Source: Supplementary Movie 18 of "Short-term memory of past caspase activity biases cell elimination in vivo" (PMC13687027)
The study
The authors image the notum, a single-layer epithelium on the back of the living Drosophila pupa, and use light to activate caspases, asking what decides whether a cell with active caspases dies. Dying cells are extruded from the epithelium, their apical area shrinking until it closes.

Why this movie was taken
It tests the role of Diap1, an inhibitor of apoptosis. The pnr-Gal4 driver expresses both extra Diap1 (UAS-diap1) and optoDronc::GFP, an initiator caspase (Caspase-9 type) that clusters and is activated by blue light. A mild blue-light pulse is given, then the tissue is followed to 90 min. One panel: the opening image shows optoDronc::GFP (green); later frames show cell contours with E-cad::mKate (grey), with elapsed time printed. The red label "Deaths" refers to marks for dying cells (red dots in related movies). Related movies are local z-projections with anterior left, posterior right. Pupae were 18 h or 24 h after pupal formation (which one is unsure). The scale bar length is not stated for this movie (50 µm in similar ones).

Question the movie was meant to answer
How does the notum with extra Diap1 respond to a pulse of optoDronc activation, and are cells extruded, how many, when and where?

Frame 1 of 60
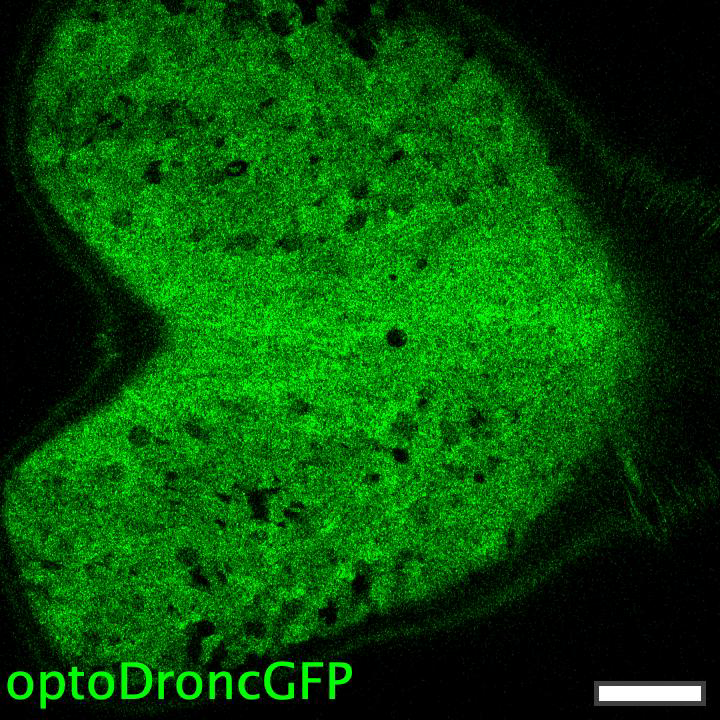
The notum epithelium here carries both an apoptotic trigger and extra amounts of its brake. Normally, Dronc is activated on a scaffold and then cleaves effector caspases such as Drice. Diap1 restrains both tiers by binding and ubiquitinating caspases, and work elsewhere shows that losing it is enough to kill most fly cells. In optoDronc, blue light replaces the upstream signal by clustering the caspase. A cell committed to leaving then constricts its apical face while its neighbours close over it, keeping the sheet sealed. The experiment asks whether added Diap1 intercepts this cascade before extrusion.

At this point the tissue is loaded with the trigger: optoDronc::GFP fills a broad, continuous domain on both sides of the midline, strongest along the midline itself, as expected for pnr-Gal4. Nearly all cells in this domain should therefore be able to respond. The signal looks diffuse, with no clear clusters at this resolution. Scattered dark gaps are probably cells with little reporter, such as sensory organ cells, or places where the imaging plane misses cytoplasm; they cannot be read as deaths. The extra Diap1 is unlabelled and only inferred from the genotype. Blue excitation of GFP probably also delivers the activating pulse, so this is effectively time zero.

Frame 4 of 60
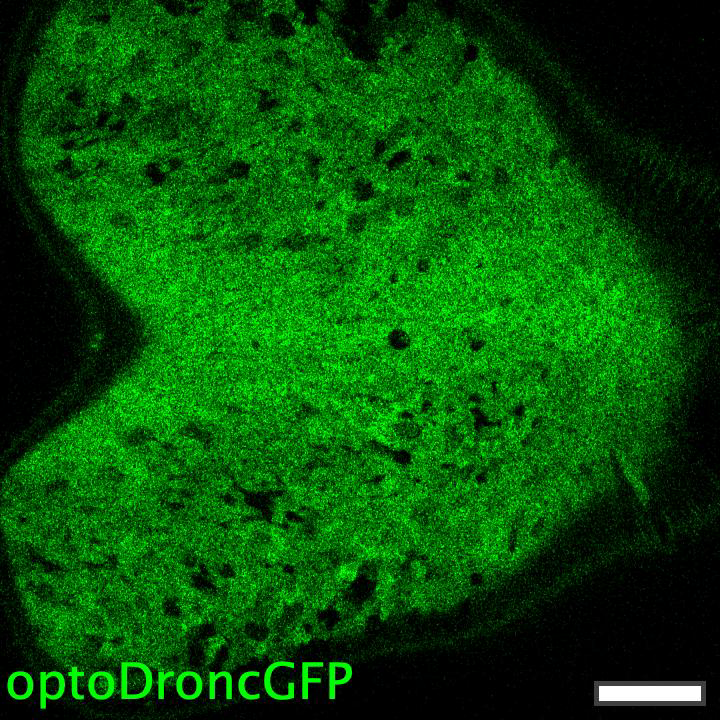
The tissue shows no sign of elimination yet; what changes is probably the depth at which the cells are sampled. The optoDronc::GFP domain now reaches further at both its anterior and posterior margins, while a round gap near the midline stays almost in place. Real tissue stretching would probably have displaced such landmarks too, so the simplest reading is an optical section slightly deeper through a dome-shaped notum. That also favours the earlier suggestion that many dark gaps reflect imaging plane: several irregular ones open or enlarge away from the midline, probably spaces between cell bodies or unlabelled cells, not extrusions. Without junctions in view, apical closure cannot be judged.

optoDronc stays diffuse at this resolution. Small clusters could escape detection, and extra Diap1 would be expected to restrain activated caspases rather than prevent light-driven clustering itself, so the diffuse signal does not reveal whether the brake is working.

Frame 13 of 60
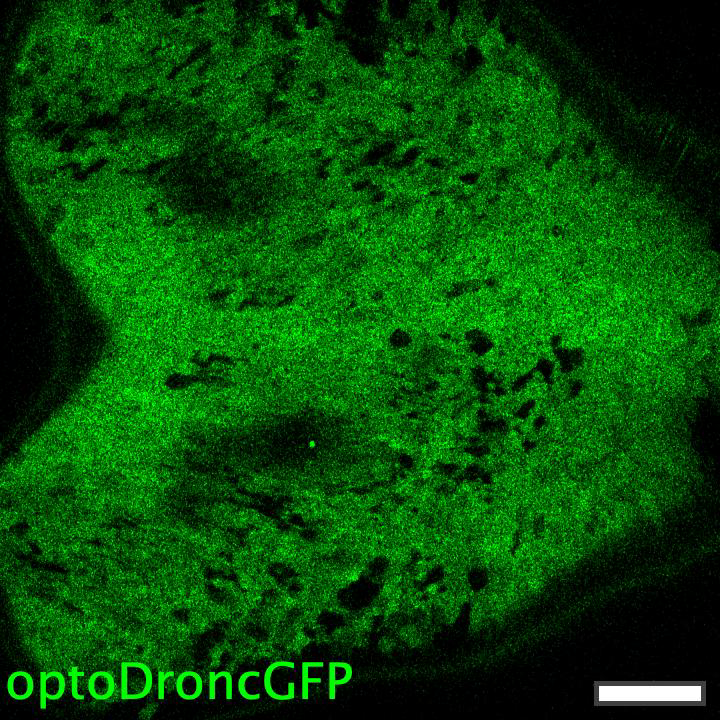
The epithelium is probably not changing state here; the optical section seems to be passing through to its basal side. The optoDronc domain widens again at its anterior and posterior margins, while two blurred dim patches develop on either side of the midline. A plane descending through a paired dome would do this, leaving the sheet first at its two crests and entering the unlabelled space beneath. Mass death is a poor explanation, because it would be unlikely to spare the round midline gap's position or to empty two roughly mirror-image areas without visible fragments.

The new anterior–posterior elongated gaps near the midline, and the cluster further posterior, are probably unlabelled cells or spaces near the basal surface, so they too say little about extrusion. One compact optoDronc-rich spot appears within a dim patch: it could be an aggregate, or debris from an extruded or engulfed cell, but a single spot cannot establish a death. Whether Diap1 holds the caspases back remains open.

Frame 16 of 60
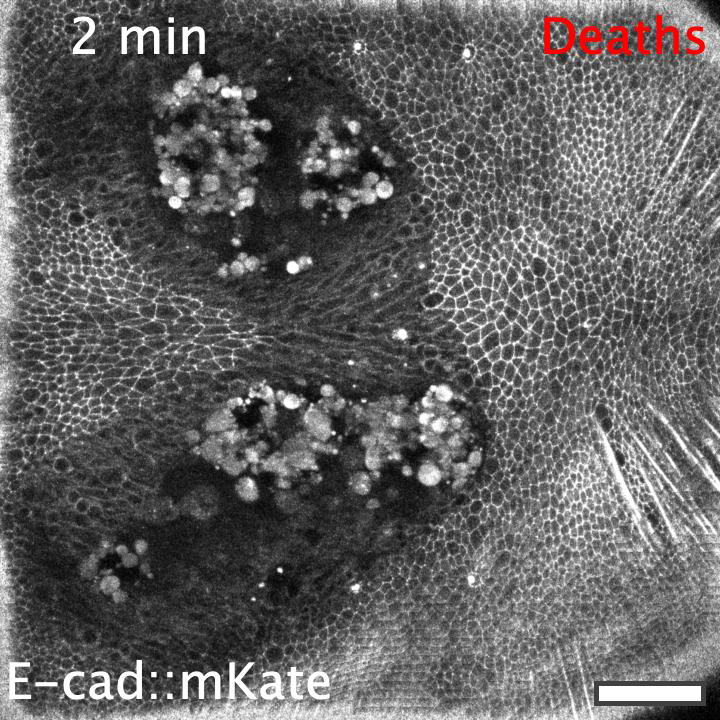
Two minutes after the pulse the notum shows no sign of elimination wherever its junctions are in view: E-cad::mKate outlines unbroken contacts over the posterior notum and along the anterior midline, no cell carries a death mark, and no apical closure is obvious. Much of the tissue on either side of the midline cannot be judged yet. Cells near the anterior midline are long along the body axis and narrow across it. In other work the midline is crowded and compressed and is the region where most notum cells are normally eliminated (PMC12992536), so their shape probably reflects this crowding rather than a caspase response.

The clusters of globules are probably fat body cells packed with granules, lying beneath the epithelium where the projection drops below the junctions. Their presence this early, close to the earlier dim patches, argues against mass death and supports a section through domed tissue. Deaths in these areas could be missed.

Two pairs of compact E-cad-rich spots mirror each other across the midline, probably sensory organs, and the more posterior pair matches optoDronc-poor gaps. The round midline gap also coincides with such a spot, so it is probably a specialised cell or group with little reporter, rather than a hole.

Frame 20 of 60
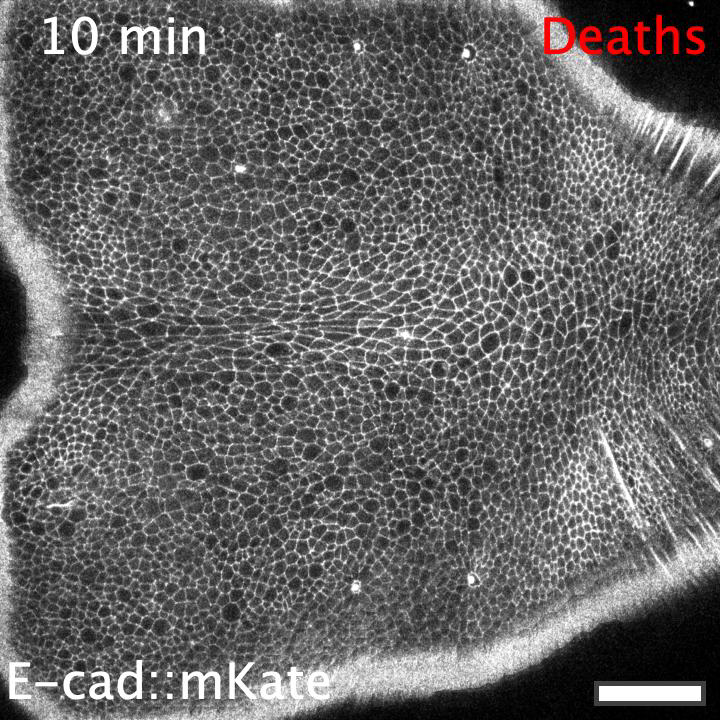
Ten minutes after the pulse, the notum is still an intact epithelium and has not begun visible elimination. E-cad::mKate junctions run unbroken across both sides of the midline, no death is marked, and I see no cluster of neighbours drawing into a rosette around a closing apex. From 4 min on, the sheet is also complete above the former globule patches. That confirms the projection had dropped beneath living cells there, since an epithelium could not be rebuilt in two minutes.

Scattered cells have broad, rounded, dark apices, the opposite of the shrinkage expected before extrusion. Several in the posterior tissue appear or fade within minutes, so many are probably rounding for mitosis, although no division is clearly resolved here.

This quiet fits Diap1 holding caspases below the level needed for extrusion, but it is not yet proof. In the study's companion movie of a mild pulse without extra Diap1 (~20 h), the first death marks appear at 8 min and only about five by 10 min, so most induced extrusions would not be due yet.

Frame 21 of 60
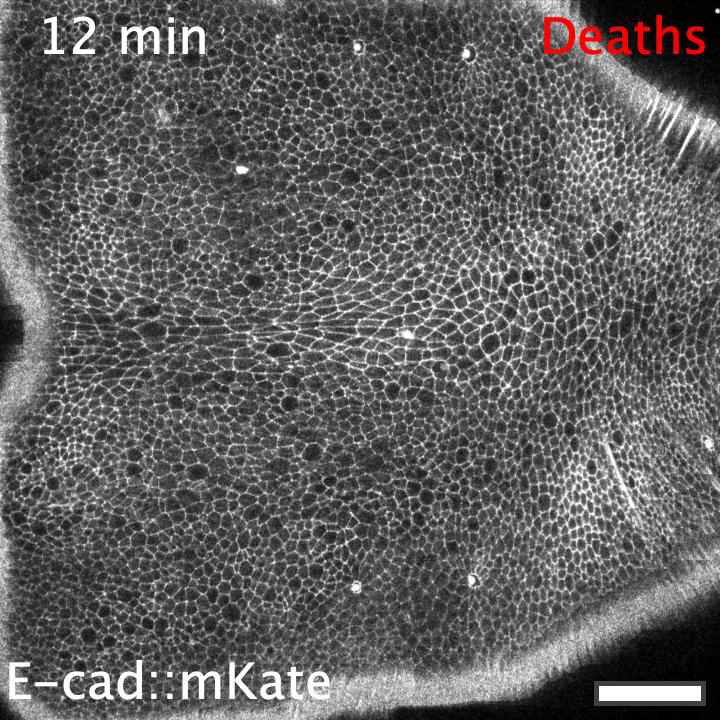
The notum holds steady as a sealed epithelium at 12 min, with no death marked and no apex clearly closing. The main difference, in the posterior-lateral tissue, is best explained by a shift in projection depth. Most of the bright streaks fade within two minutes and cell outlines now show where they lay, so they were probably folds or overlying cuticle rather than tears or stressed junctions.

A few rounded, dark apices now stand out beside the remaining streak. They may be cells rounding for mitosis, or cells the new plane has just revealed. Others, including a pair near the posterior midline, persist without shrinking, so they are not being extruded.

Neighbouring junctions converge on the posterior lateral E-cad-rich spot like a rosette, but its compact, ringed centre does not close, which fits a sensory organ rather than a dying cell. Two more quiet minutes remain compatible with Diap1 protection, but are too early to demonstrate it.

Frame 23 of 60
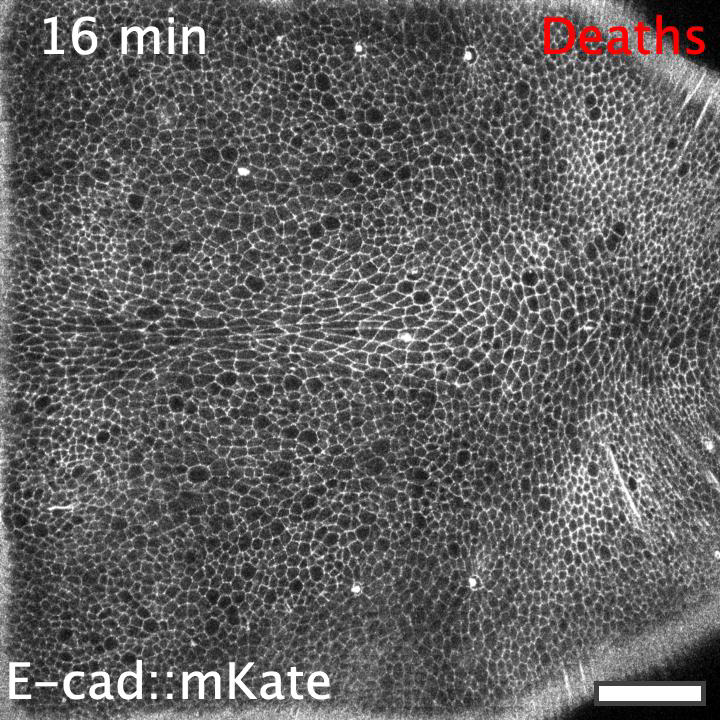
The notum is still keeping its cells at 16 min, and some of them are dividing. E-cad::mKate junctions stay continuous, no death is marked, and no apex can be followed closing. The sheet now also appears along the anterior and lateral margins, but that is the projection reaching more tissue rather than the epithelium spreading, because the sensory organ spots barely move.

One of the two rounded cells near the posterior midline loses its broad, dark apex at 14 min, and small narrow cells take its place, while its neighbour stays round at 16 min. An extruding cell would instead leave neighbours meeting at a point, so this is probably a division. Two other cells round up near the midline E-cad-rich spot by 16 min, as expected in the pupal notum, where other work finds about 17,000 divisions among some 10,000 cells tracked over 14 h (PMC4811803).

The quiet is starting to mean something: in the companion movie of a mild pulse without extra Diap1, about a dozen deaths are already marked by 16 min, against a few in the unlit animal.

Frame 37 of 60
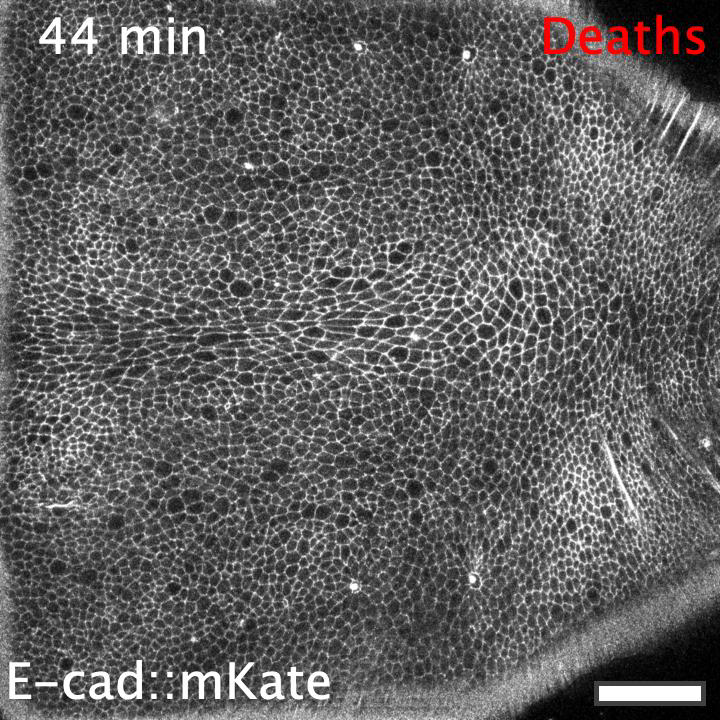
The notum is now well into the period when optoDronc-driven extrusion would be expected, and it is still keeping its cells. At 44 min E-cad::mKate junctions remain continuous, no death is marked, and no apex can be followed closing into a rosette. The sensory organs have barely moved, so there is no sign of tissue collapsing inward to fill lost area. In the companion movie of a mild pulse without extra Diap1, about 36 deaths are marked by this time, and about 13 even in the unlit animal, mostly near the midline. The silence here therefore suggests that Diap1 blocks both light-driven deaths and the normal developmental ones, so a sublethal pulse alone is a poor explanation. Pupal age could still lower the number: an 18 h companion shows far fewer deaths after a pulse, though not zero.

Diap1 is probably blocking both Dronc and the effector caspases, which in other work start extrusion by dismantling apical microtubules (PMC9233712).

Cells continue to divide. The second rounded cell of the earlier posterior midline pair pinches at 18 min. Nearer the midline, another rounded cell becomes dumbbell-shaped at 34 min and is two small cells by 36 min, which is cytokinesis rather than closure of an apex.

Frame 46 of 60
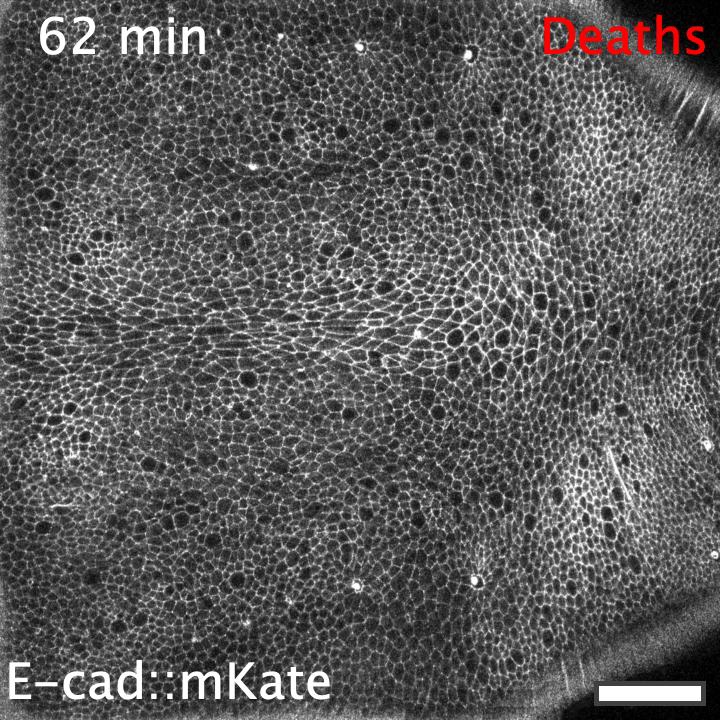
An hour after the pulse, the notum is still retaining its cells. At 62 min the E-cad::mKate network is closed, no death is marked, and no apex can be followed shrinking to a point. Sensory organs keep their spacing, so lost area is not pulling the sheet inward.

The trigger itself has probably faded: optoDronc clustering relies on CRY2, whose clusters in other work fall apart within minutes in the dark. Any later deaths would then depend on caspases already cleaved, and extra Diap1 could restrain these by binding and ubiquitination. In the companion movie of a mild pulse without extra Diap1, most deaths have been marked by now, so a large late wave here is less likely.

Cell rounding continues, now prominently at the posterior midline, where about five neighbouring cells swell together between 54 and 62 min; by 62 min one of them is lengthening as if about to divide. Posterior-laterally, two rounded apices beside a sensory organ at 54 min are gone by 58 min, leaving no rosette. Near the lateral streak, two adjacent cells become round together by 58-62 min. They are neighbours entering mitosis rather than sisters, since both were already separate cells before they rounded.

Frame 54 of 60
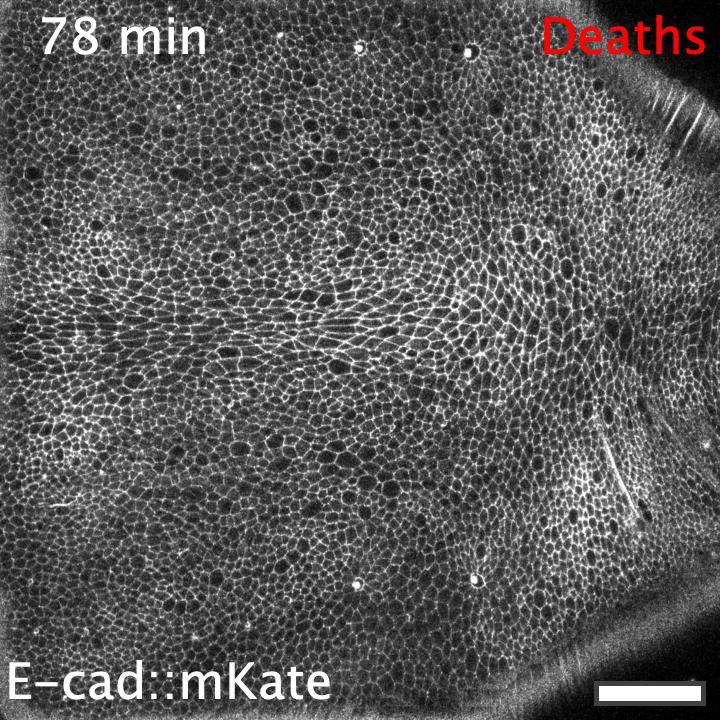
The notum is still keeping its cells at 78 min, and its epithelial cells are carrying on with the cell cycle. The E-cad::mKate network stays closed, no death is marked, and the sensory organs hold their spacing, so no tissue-scale loss of area is visible.

The rounded cells at the posterior midline divide one after another between 64 and 70 min, each broad apex giving way to two smaller cells; one more that rounds there later splits by 78 min. The rounded pair near the lateral streak also splits at about 68-70 min. Several junctions meet at one bright point among the midline daughters, but I see no apex shrink into it, so it is probably a contact left by the divisions rather than an extrusion. Just beside that group, two neighbouring cells stand rounded with strong E-cad outlines from 70 min. At 78 min one of them is crossed by a bright junction, again probably cytokinesis, while the other stays round.

Continued division means that any remaining caspase activity in these cells is below the killing level, as expected if Diap1 restrains it. A weak pulse alone explains this less well, because the unlit companion animal already has about 30 deaths marked by this time.

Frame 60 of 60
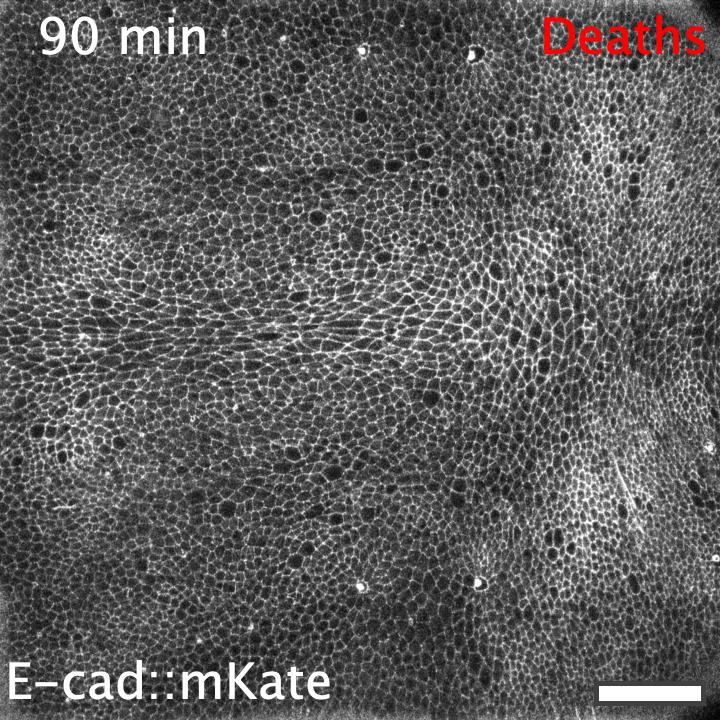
The notum reaches 90 min with its sheet closed and no death marked, so across the whole movie the answer to the experiment is no detected extrusion. The E-cad::mKate network is continuous, and sensory organs keep their spacing; the lateral margins come and go with projection depth.

Beside the posterior midline, the remaining rounded cell with a strong E-cad outline splits into two small cells at 82 min. A further cell next to it rounds at 80-82 min and gives small cells by 84 min. By 86-90 min a group of small, narrow cells with strong outlines occupies the place, as expected after several divisions; extrusion should instead leave neighbours meeting at a point. Rounded cells keep appearing elsewhere, so the cell cycle continues.

Extra Diap1 probably holds Dronc and effector caspases below the level needed for extrusion. Over the same 90 min the study's mild-pulse movie without extra Diap1 has about 50 marked deaths and its unlit partner about 38. A weak pulse, or less optoDronc because two UAS transgenes share Gal4, could therefore reduce induced deaths but would not by itself remove the spontaneous ones. Pupal age may differ between movies, so a matched sibling is still needed. Survival also does not show that caspases were completely silent.

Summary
The notum stays a sealed epithelium throughout, even though its central domain carries optoDronc. Light-clustered Dronc should activate effector caspases, which drive apical constriction and extrusion. Diap1 restrains both tiers, and extra Diap1 is expected from the genotype but is not labelled here. The opening views, a few depths through the domed tissue, show optoDronc::GFP widely expressed, diffuse at this resolution. At 2 min the projection drops beneath parts of the sheet, exposing globules that are probably fat body; from 4 min continuous E-cad::mKate junctions cover those areas, so they were not wounds. From 4 to 90 min no death is marked and no apex can be followed closing into a rosette. Cells keep dividing instead: one near the posterior midline pinches in two at 34-36 min, a group of about five rounded there divides at 64-70 min, and more follow at 78-84 min. The lateral sensory organ spots keep their spacing to within about 1%, arguing against large-scale tissue loss.

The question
I detect no extrusion: no marked deaths at any time or place up to 90 min. The movie answers the descriptive question clearly within that window, best shown at frames 21 (12 min), 37 (44 min), 46 (62 min) and 60 (90 min). Frame 16 (2 min) cannot be scored where junctions are missing, and an isolated unmarked event could escape me. Companion movies without extra Diap1 make the absence informative. At ~20 h, about 50 deaths are marked within 90 min of a mild pulse, the first at 8 min and over half by 30 min, and about 38 without light, mostly near the midline. Even an 18 h pupa has nearly 20 after a pulse. So extra Diap1 probably blocks induced and developmental deaths alike; in other work it also widens the adult midline, as blocking elimination should (PMC12992536). A weak pulse or diluted optoDronc would not remove spontaneous deaths, but differences in age could contribute. A matched sibling with a neutral second UAS transgene, with a caspase sensor, would settle this, and longer imaging would exclude deaths after 90 min.

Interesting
1. Cells divide after the pulse, with several neighbours at the posterior midline rounding and dividing together. Diap1-protected cells may stay fully functional, or this may be the normal developmental mitotic schedule, since rounded cells also appear in the companion movies. I am confident that they divide, but not that Diap1 or light affects the rate. Test with a histone marker, comparing mitotic rates with and without light in age-matched siblings.

2. Two E-cad-rich spots, one at the midline and one anterior-lateral, match optoDronc-poor gaps in frame 1. From 4 to 90 min the midline spot shifts posteriorly by about one cell width and is hard to find after about 70 min, and the anterior-lateral one shifts by about two and shrinks, while the posterior-lateral spots persist almost in place. They may not be sensory organs as I suggested, but perhaps specialised cells or remnants of cells that left earlier. I am unsure, since projection depth could contribute. Test with a sensory-lineage marker and full z-stacks.

3. Junctions radiate from one posterior-lateral E-cad-rich spot, especially by 62-90 min, without its centre closing. A sensory organ may be pulling on its neighbours. The pattern is moderately clear; tension is a guess. Test by laser ablation of radial junctions and myosin imaging.

